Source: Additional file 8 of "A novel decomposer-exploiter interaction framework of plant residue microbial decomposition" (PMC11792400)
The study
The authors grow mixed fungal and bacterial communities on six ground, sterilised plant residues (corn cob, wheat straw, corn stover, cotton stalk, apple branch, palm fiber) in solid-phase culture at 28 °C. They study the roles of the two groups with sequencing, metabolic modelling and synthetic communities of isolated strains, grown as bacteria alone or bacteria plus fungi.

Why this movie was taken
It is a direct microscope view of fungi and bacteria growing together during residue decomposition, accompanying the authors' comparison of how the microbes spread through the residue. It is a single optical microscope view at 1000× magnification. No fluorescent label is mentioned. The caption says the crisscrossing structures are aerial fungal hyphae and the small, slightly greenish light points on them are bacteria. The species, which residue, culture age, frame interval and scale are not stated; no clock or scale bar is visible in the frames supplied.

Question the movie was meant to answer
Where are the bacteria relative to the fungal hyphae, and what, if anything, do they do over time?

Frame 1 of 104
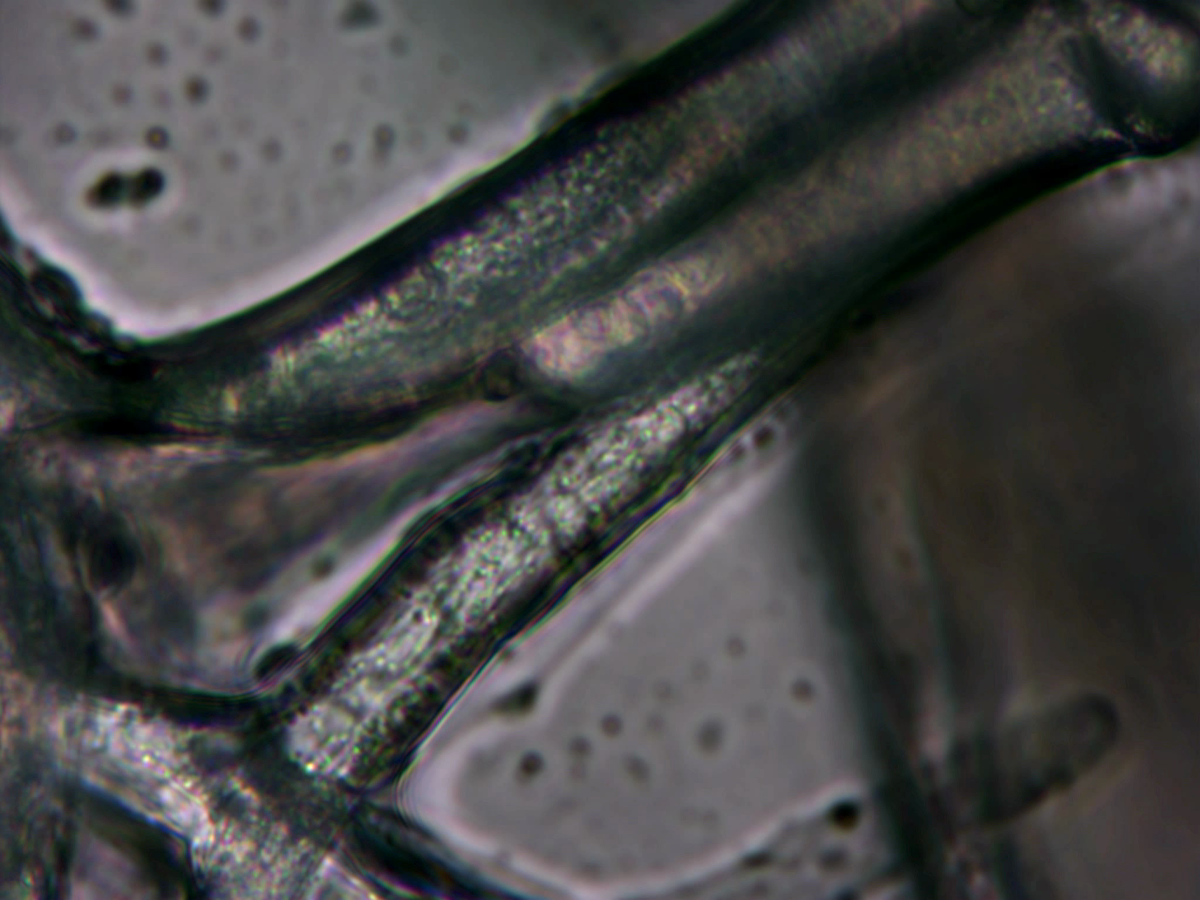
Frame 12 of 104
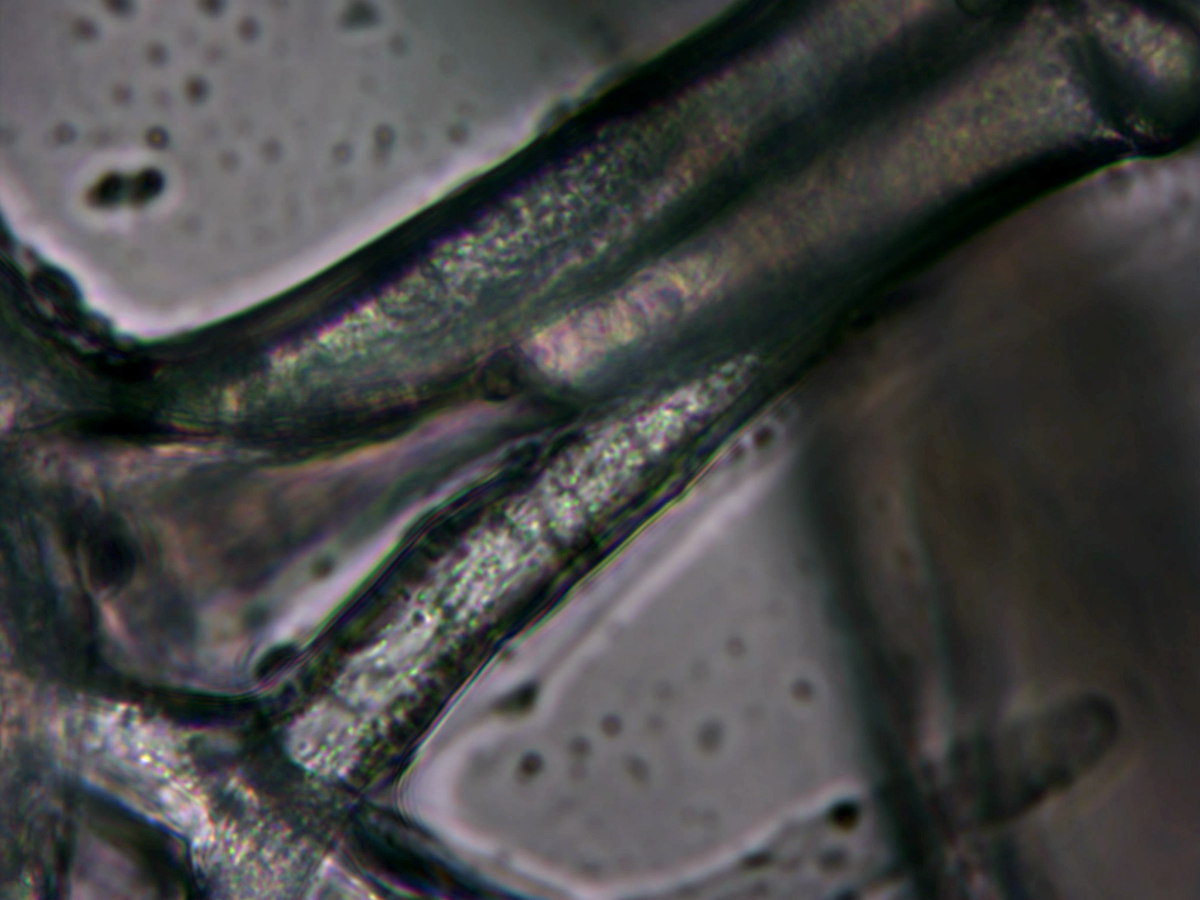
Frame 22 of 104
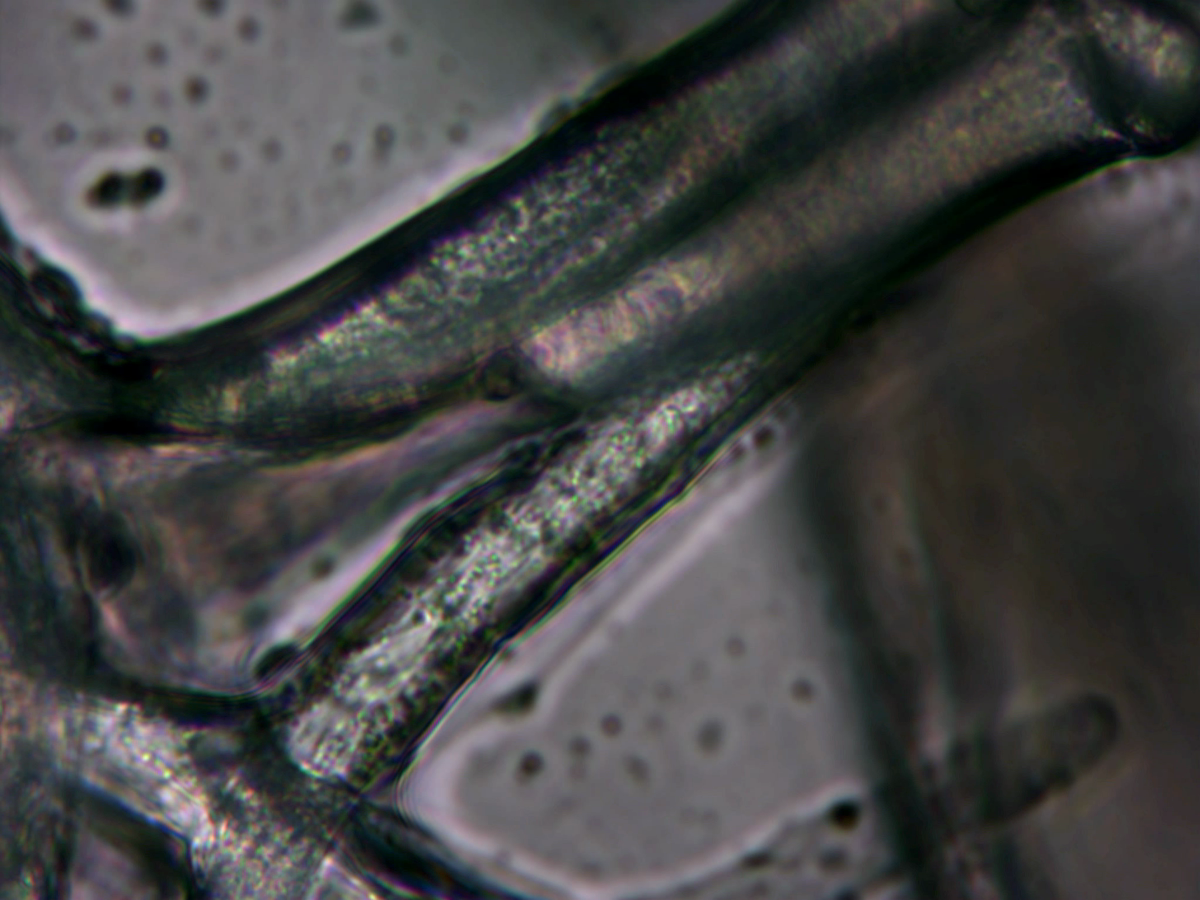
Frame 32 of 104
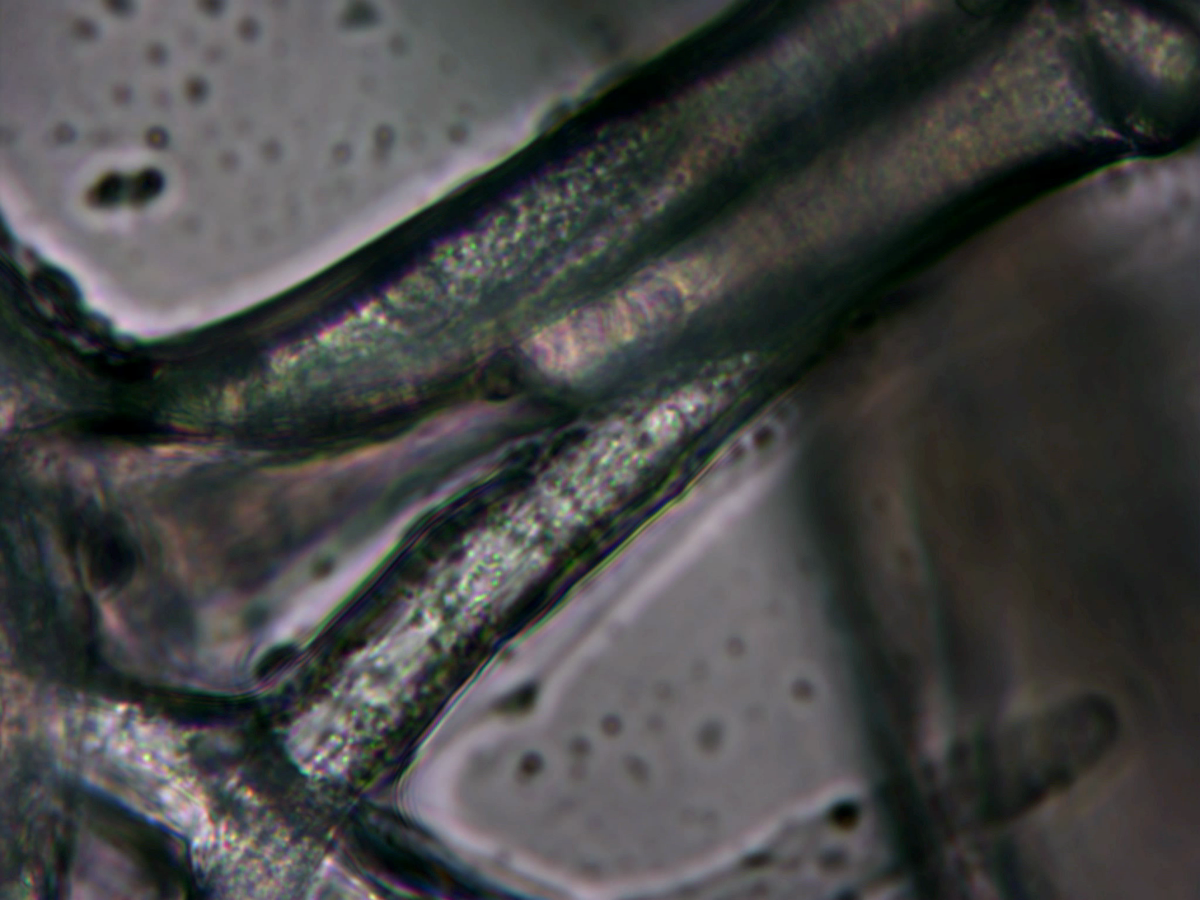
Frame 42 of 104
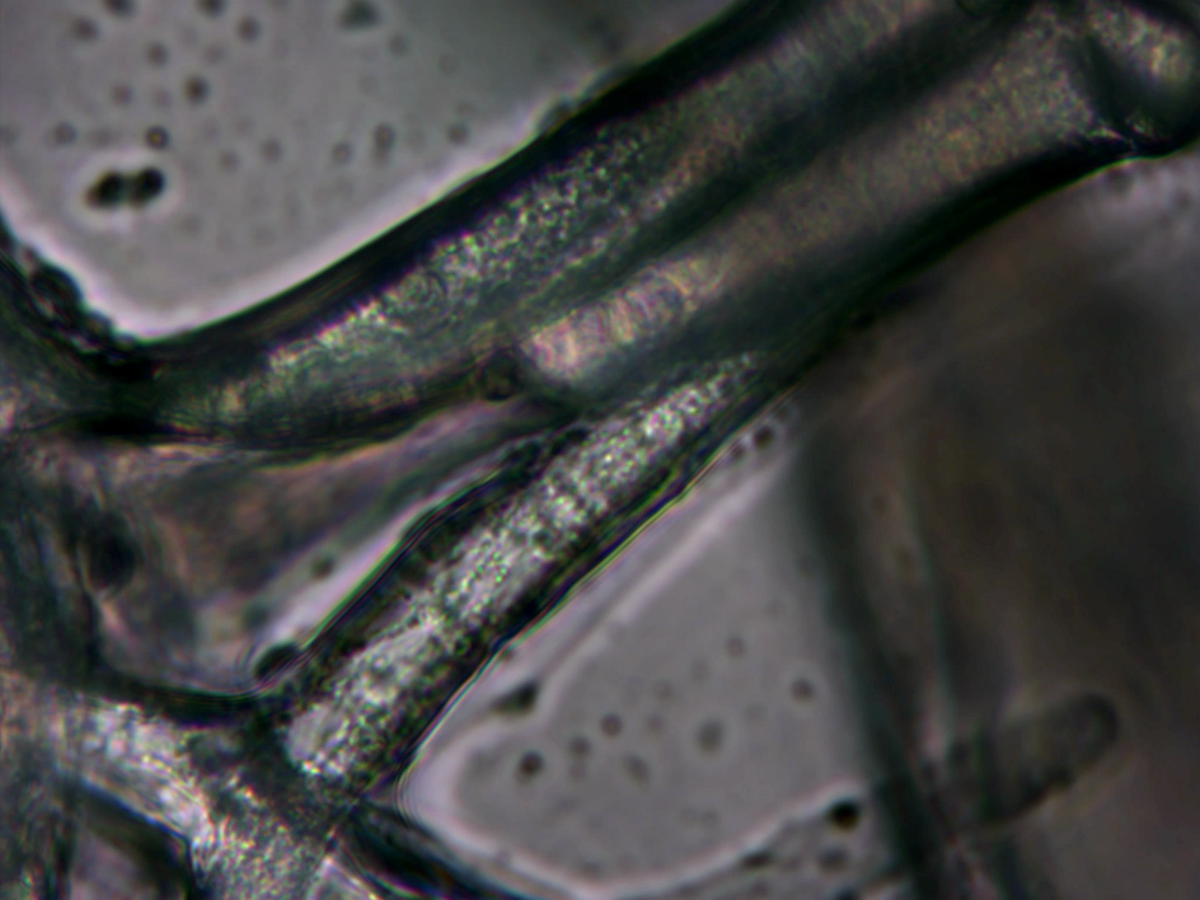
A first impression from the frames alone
A minority of particles runs one way in straight lanes through a jostling majority. Seen: across the intervals I followed, most bright points shuffle locally while a few run along straight lanes, overwhelmingly toward the lower junction, and the larger clusters stay put. Established: Brownian motion gives no preferred direction, and organelles in fungal hyphae can combine random motion with occasional directed runs. Inference: a shared direction among few particles does not fit flow of the whole contents. It fits a thin flowing layer, polarised motor tracks, or bacteria all swimming one way in a film. If the points are bacteria, this is directed dispersal along a hypha. If they are granules, it is the fungus's own transport, and the caption's identification would need revising.

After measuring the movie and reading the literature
One-way particle lanes inside a fungal thread
In one hypha of one movie a minority of specks makes straight, mostly one-way runs past many specks that go nowhere, and without any stain this looks more like the fungus moving its own granules than like bacteria travelling along its surface.

No stain, bacteria-free control, inhibitor, depth, scale or frame interval is available, so what the moving specks are cannot be tested here. Their movement can.

The picture is stable, with drift of 0.1 px or less. In kymographs of the central hypha most grains hover around one place, while a minority draws straight diagonals towards the lower junction, some for 100-200 px.

A detector for runs of 24 frames found 40 of 45 clear runs in that direction, and 14 of 14 of those at 3 px/frame or faster. Ten directionless surrogates gave only 1-3 down each. Reversing or mirroring the movie reversed the result. Implanted spots showed that one long run can be counted two or three times; wider merging leaves 28 of 31. These are counts of runs, not particles. At a looser threshold it is 76 of 93, where the upward ones are at noise level. The bulk does not drift: displacement peaks at zero in 6 of 6 lane bands.

Some results limit the claim. The bias is missing in lanes 24-46, and in two other hyphae the counts are 10/6 and 3/3. So it is a property of part of one hypha.

What are the runners? The caption calls the greenish, directionally flowing points bacteria. Green also fringes hyphal walls and static structures. Runners are slightly greener than bright peaks generally, 14.4 against 11.0, with wide overlap, a weak point for the caption. The grains are round and packed between the wall lines. No run occurs in two clear gaps where implanted spots were found, though a film held on the hypha would also leave gaps empty.

Directed organelle runs are standard in fungal hyphae, but usually two-way (PMC4148197). Bacteria do swim in liquid on hyphae (PMC5780524; PMC12718235). I put motor-driven fungal granules at about 75%, a thin streaming layer at about 14% and surface bacteria at about 9%. These odds are judgement; the mechanism is untested.

The first reader's observation holds for this hypha. Its interpretation is partly supported: whole-content flow does not fit, but its three options (layer, tracks, bacteria) are not separated by the data. Directed flow is in the caption, and organelle transport is known. What remains is a caution about one movie: by itself it does not show that the moving points are bacteria. The DNA assays (Fig. S7; Fig. S9) are separate evidence on spread and are unaffected. A DNA stain or a bacteria-free culture filmed the same way would decide it.

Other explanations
1. A thin streaming layer inside the hypha carrying granules, about 14%. For: one shared direction, 14 of 14 fast clear runs. Against: bulk peak 0 in 6 of 6 bands and runs of differing speed in neighbouring lanes. Not excluded, because depth is unresolved.
2. Bacteria moving one way in a surface film (the caption's reading), about 9%. For: such movement is real on Mucor (PMC5780524) and Pythium (PMC12718235), about two thirds of Pseudomonas cells there move below 5 um/s, and runners are slightly greener. Against: narrow straight lanes, packed granular lumen, green on static walls, 0 runs in 2 clear gaps.
3. Bacteria inside the hypha carried by the fungus, about 1%. No test available.
4. Chance linking, drift or compression, below 1%. Surrogates give 1-3 down against 40; drift 0.1 px or less.

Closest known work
Nearest opened: PMC4148197 (passages), review of early endosomes moving both ways along microtubules in hyphae by kinesin-3 and dynein. Same: directed runs in hyphae. Differs: labelled, known species, two-way. What is left as new is only a strongly one-way, unlabelled example in one hypha of unknown species.
PMC5780524 (passages): Serratia swims in the liquid layer on Mucor hyphae. Same: movement along hyphae. Differs: identified bacteria, outside film.
PMC12718235 (opened): labelled Pseudomonas on Pythium, slow mean about 2 um/s and fast above 20 um/s. Differs: label, scale and timing known.
PMC9637149 (passages): lipid droplets of about 0.5-0.8 um in Phycomyces. Same: round bright grains without label. No transport in the passages read.
PMC10964749 (one passage): mentions cytoplasmic streaming in AM fungi, no matching measurement.
PMC5693997 (tried): no passage matched the words searched, so only its abstract was seen.
Not opened, listing only: PMC5176036, peroxisome motility; PMC2694278, streaming in Neurospora.

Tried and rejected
The first detector printed nothing and was rewritten. Correlation without subtracting the static mean gave asymmetries of both signs from fixed texture; the mean-subtracted version is used. Slant-stack power peaks at +1 px/frame in average, suggesting slow drift of everything, but that measure was high-passed in time; displacement peaks at 0. 12 of 17 upward detections lie near a downward one; not used as evidence for two-way traffic, since 17 is at noise level. A montage meant to show one run did not make it clear, so kymographs are cited instead. Absolute speed was not attempted: no scale or frame interval. Searches for a warning that granules may be mistaken for highway bacteria, and for lipid-droplet transport, found no direct match.

